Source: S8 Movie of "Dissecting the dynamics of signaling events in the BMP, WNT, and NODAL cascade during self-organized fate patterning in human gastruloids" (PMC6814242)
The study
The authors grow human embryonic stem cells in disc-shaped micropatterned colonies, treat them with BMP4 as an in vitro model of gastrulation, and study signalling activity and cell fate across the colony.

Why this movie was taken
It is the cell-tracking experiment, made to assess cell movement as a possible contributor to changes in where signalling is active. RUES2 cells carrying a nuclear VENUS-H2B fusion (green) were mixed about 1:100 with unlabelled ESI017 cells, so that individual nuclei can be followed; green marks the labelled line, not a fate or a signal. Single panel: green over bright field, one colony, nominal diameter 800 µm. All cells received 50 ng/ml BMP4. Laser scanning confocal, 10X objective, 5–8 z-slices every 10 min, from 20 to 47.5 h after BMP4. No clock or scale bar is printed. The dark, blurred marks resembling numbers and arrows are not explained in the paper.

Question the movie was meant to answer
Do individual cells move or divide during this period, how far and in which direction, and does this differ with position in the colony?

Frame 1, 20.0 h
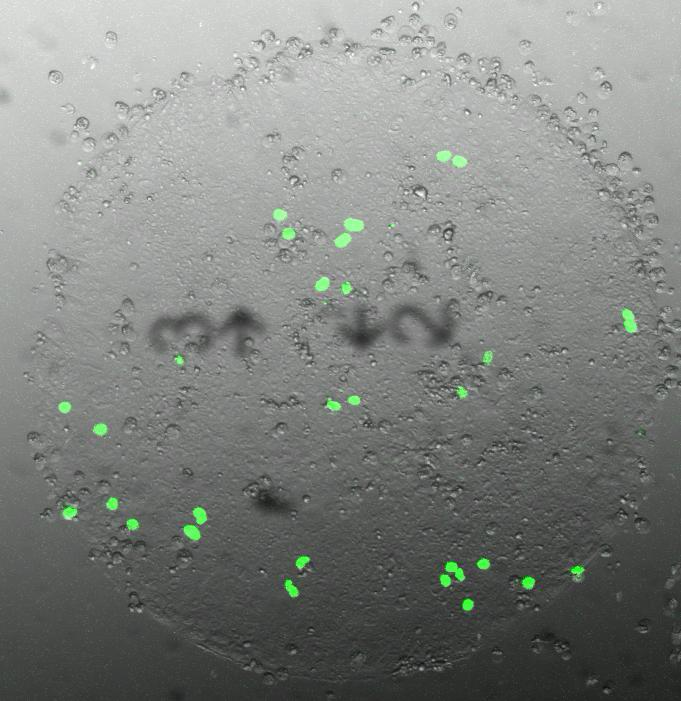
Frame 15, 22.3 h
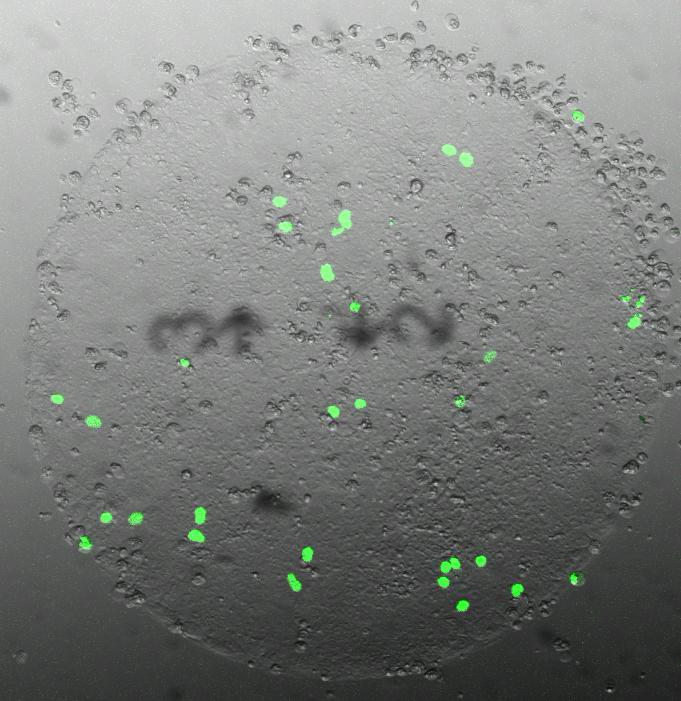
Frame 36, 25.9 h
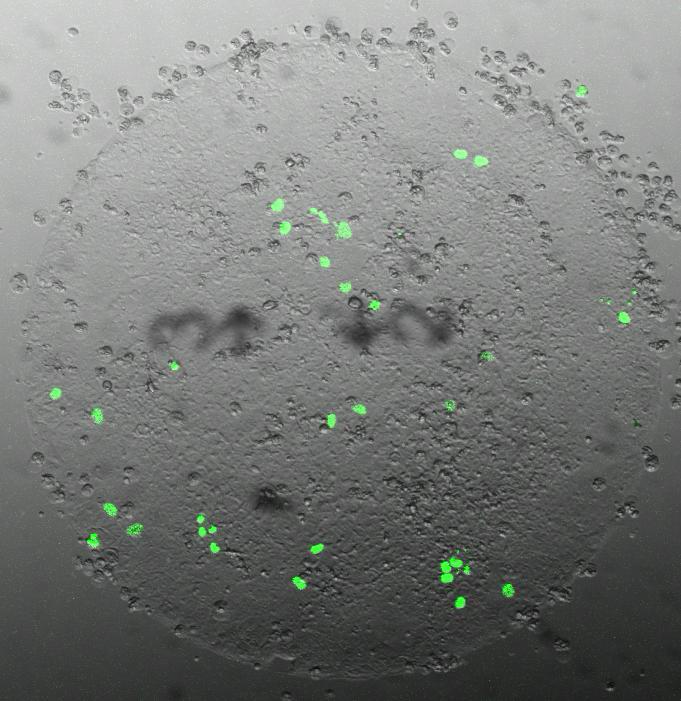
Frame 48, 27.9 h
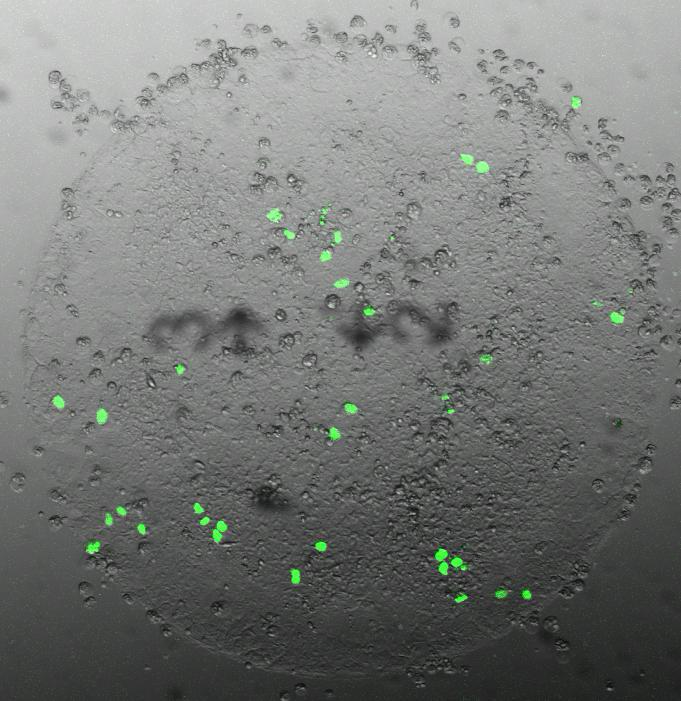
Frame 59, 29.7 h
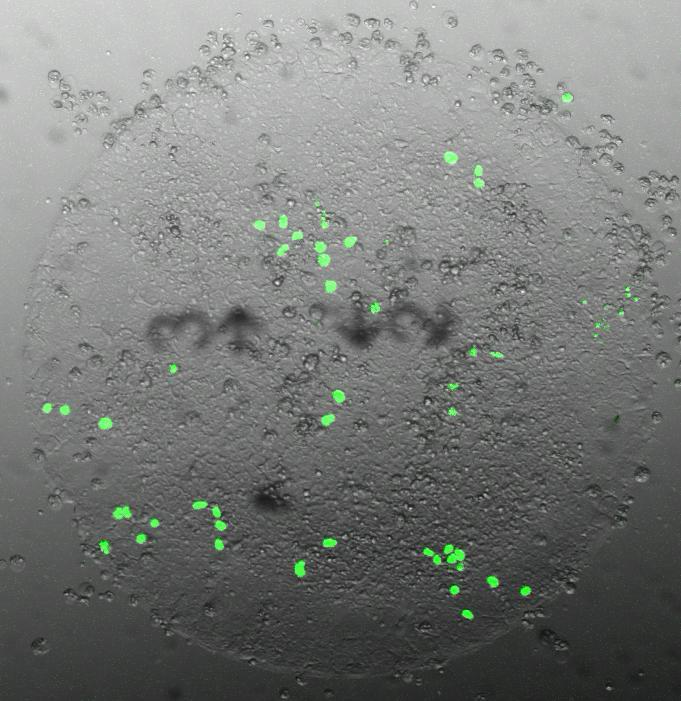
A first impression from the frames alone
The tissue may slowly narrow along one axis and lengthen along the other, beneath the random jostling. Inner left-border and outer lower-left lineages drift persistently toward the centre, by very roughly 30-55 µm on the contact sheets. Lower-right lineages also end further in, and the dim pair right of centre shifts slightly the same way. Upper-right and lower-centre cells end further out. Left and right therefore approach each other while top and bottom move apart, which an isotropic contraction or a plain random walk would not predict. The largest smooth marginal areas also lie at the top and bottom. The inference is a colony-scale, convergent-extension-like strain or spontaneous loss of circular symmetry. The evidence is weak: one colony, about ten founder groups, clonal displacements that are not independent, and a left-border file that elongates roughly along the shortening axis. The fixed dark marks stay in place, so stage drift is not the cause.

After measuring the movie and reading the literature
No demonstrated stretching axis in this colony
A few labelled stem-cell families make this one disc-shaped colony look as if it narrows sideways and lengthens vertically, but the visible tissue texture moves inward from all sides about equally and the labelled cells alone are too few to establish an axis.

Limits first. This is one colony of the six imaged. Dense nuclei, separate layers and replicate colonies, which would settle the matter, are not available. One check also went against my simplest account: labelled nuclei do not share all of the vertical contraction of the visible texture (difference 0.070, CI 0.036-0.097).

The claim is that the colony narrows left to right and lengthens top to bottom between 20 and 47.5 h, like a small convergent extension. Half of the observation holds. Lateral families drift inward in 7 of 7 founders in my tracks and 6 of 6 in the authors', and stage drift is only 2-4 px. The other half does not: founders at top and bottom end further out in 6 of 16 cases in my tracks, against 8 of 11 in the authors' subset, which lacks the lower-right families.

The authors' subset fits -10% in x and +5% in y, with p = 0.03 if founders are independent and 0.10 over nine patches. My fuller tracks fit -9% and -2.5%, p about 0.24. Over 784 short tracklets the vertical strain is not distinguishable from zero, and the anisotropy vanishes when the left side is omitted, although it persists without the upper right. Three cells travelling 68-103 µm outward supply much of the extension in the authors' subset.

Unlabelled tissue gives a separate view. Bright-field texture moves inward at 341 of 345 outer grid points, with strains of -8.9% and -9.3%; the half-difference is 0.002, CI -0.010 to 0.016. The result does not depend on any one side. An 8% stretch imposed on the same frames was recovered at about 80%, so a texture strain of the proposed size would have been seen.

Texture and nuclei agree only moderately (r about 0.45 over 3 h). Either texture tracking is biased by debris and the advancing dense front, or labelled cells, perhaps deeper, move differently. I cannot separate these. What is seen is lateral inward drift of sparse families and inward texture movement from all sides; elongation, mechanism and layer are untested or unsupported.

The margin is not clearly two-fold (noisy), and the stained colony has a closed BRACHYURY ring. Beta-catenin controls show no stretched axis in 3 of 3, but with poor matching. The paper already reports inward movement of outer cells, with arrows for this colony and outward outliers near +100 µm. These data do not establish an axis.

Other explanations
1. Labelled or deeper cells move differently from the texture, narrowing laterally without contracting vertically (about 20%). For: nuclei minus flow eyy +0.070 (CI 0.036-0.097) and half-difference -0.041 (CI -0.078 to -0.006), checks. Against: it rests largely on the left side; without it the half-difference is -0.001, and both axes then differ from flow (+0.076, +0.077), meaning that nuclei simply contract less than texture. PIV bias from debris, changing texture or an advancing texture front would do the same.
2. True whole-tissue convergent extension (about 6%). For: authors' subset, exx -0.101 / eyy +0.054. Against: texture half-difference 0.002 with CI to +/-0.016; vertical founders outward only 6 of 16.
3. Symmetry breaking of the smooth margin along a top-bottom axis (about 4%). For: the top bay reaches about 160 um. Against: margin-width second harmonic 10 um is smaller than harmonics 1, 3, 4, 6 (21, 19, 19, 17 um; a check, noisy front); Fig 4C shows gaps all round and a closed BRA ring.
4. Stage drift or overlay artefact: excluded as source; drift is a 2-4 px translation and the overlay barely alters the red channel used for PIV (-3.3 vs +122.7 in green).

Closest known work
Nearest: PMC6814242 (source; opened). Same: this colony and the inward movement of outer cells. Differs: no direction-resolved or texture-flow analysis; what is left as new is only a measured null for axial strain in texture in one colony, plus an unexplained nuclei-texture mismatch. PMC6176930 (Blin 2018; opened): mouse ES cells; asymmetric pattern shape guides brachyury position through local density; concerns fate position, not strain in human discs. PMC7728446 (opened passages): human BMP4 micropatterns with radial fates and sorting after reseeding; no axial strain in passages read. PMC8513611 (opened passages): human 2D gastruloid patterning; no tissue strain in passages read. PMC10369253 and PMC12485718 (abstracts only): symmetry breaking or elongation in other human protocols. No hit described convergent extension in a BMP4-treated disc, which is a limited search.

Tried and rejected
Texture second-moment axis: axis ratio 1.00-1.03 with a wandering axis, confounded by illumination and debris. First Fig 4A digitisation assumed the panel equals the movie frame; re-registered with the strains unchanged. Per-founder PIV agreement over 27 h: x r = 0.57, y r = -0.14 with unregistered positions, an adverse result later sharpened by the paired test. Wholly isotropic motion of all cells, stated in my first draft, is withdrawn because nuclei and texture disagree in y. Beta-catenin signal harmonics in S7, S12, S15: no dominant second harmonic.

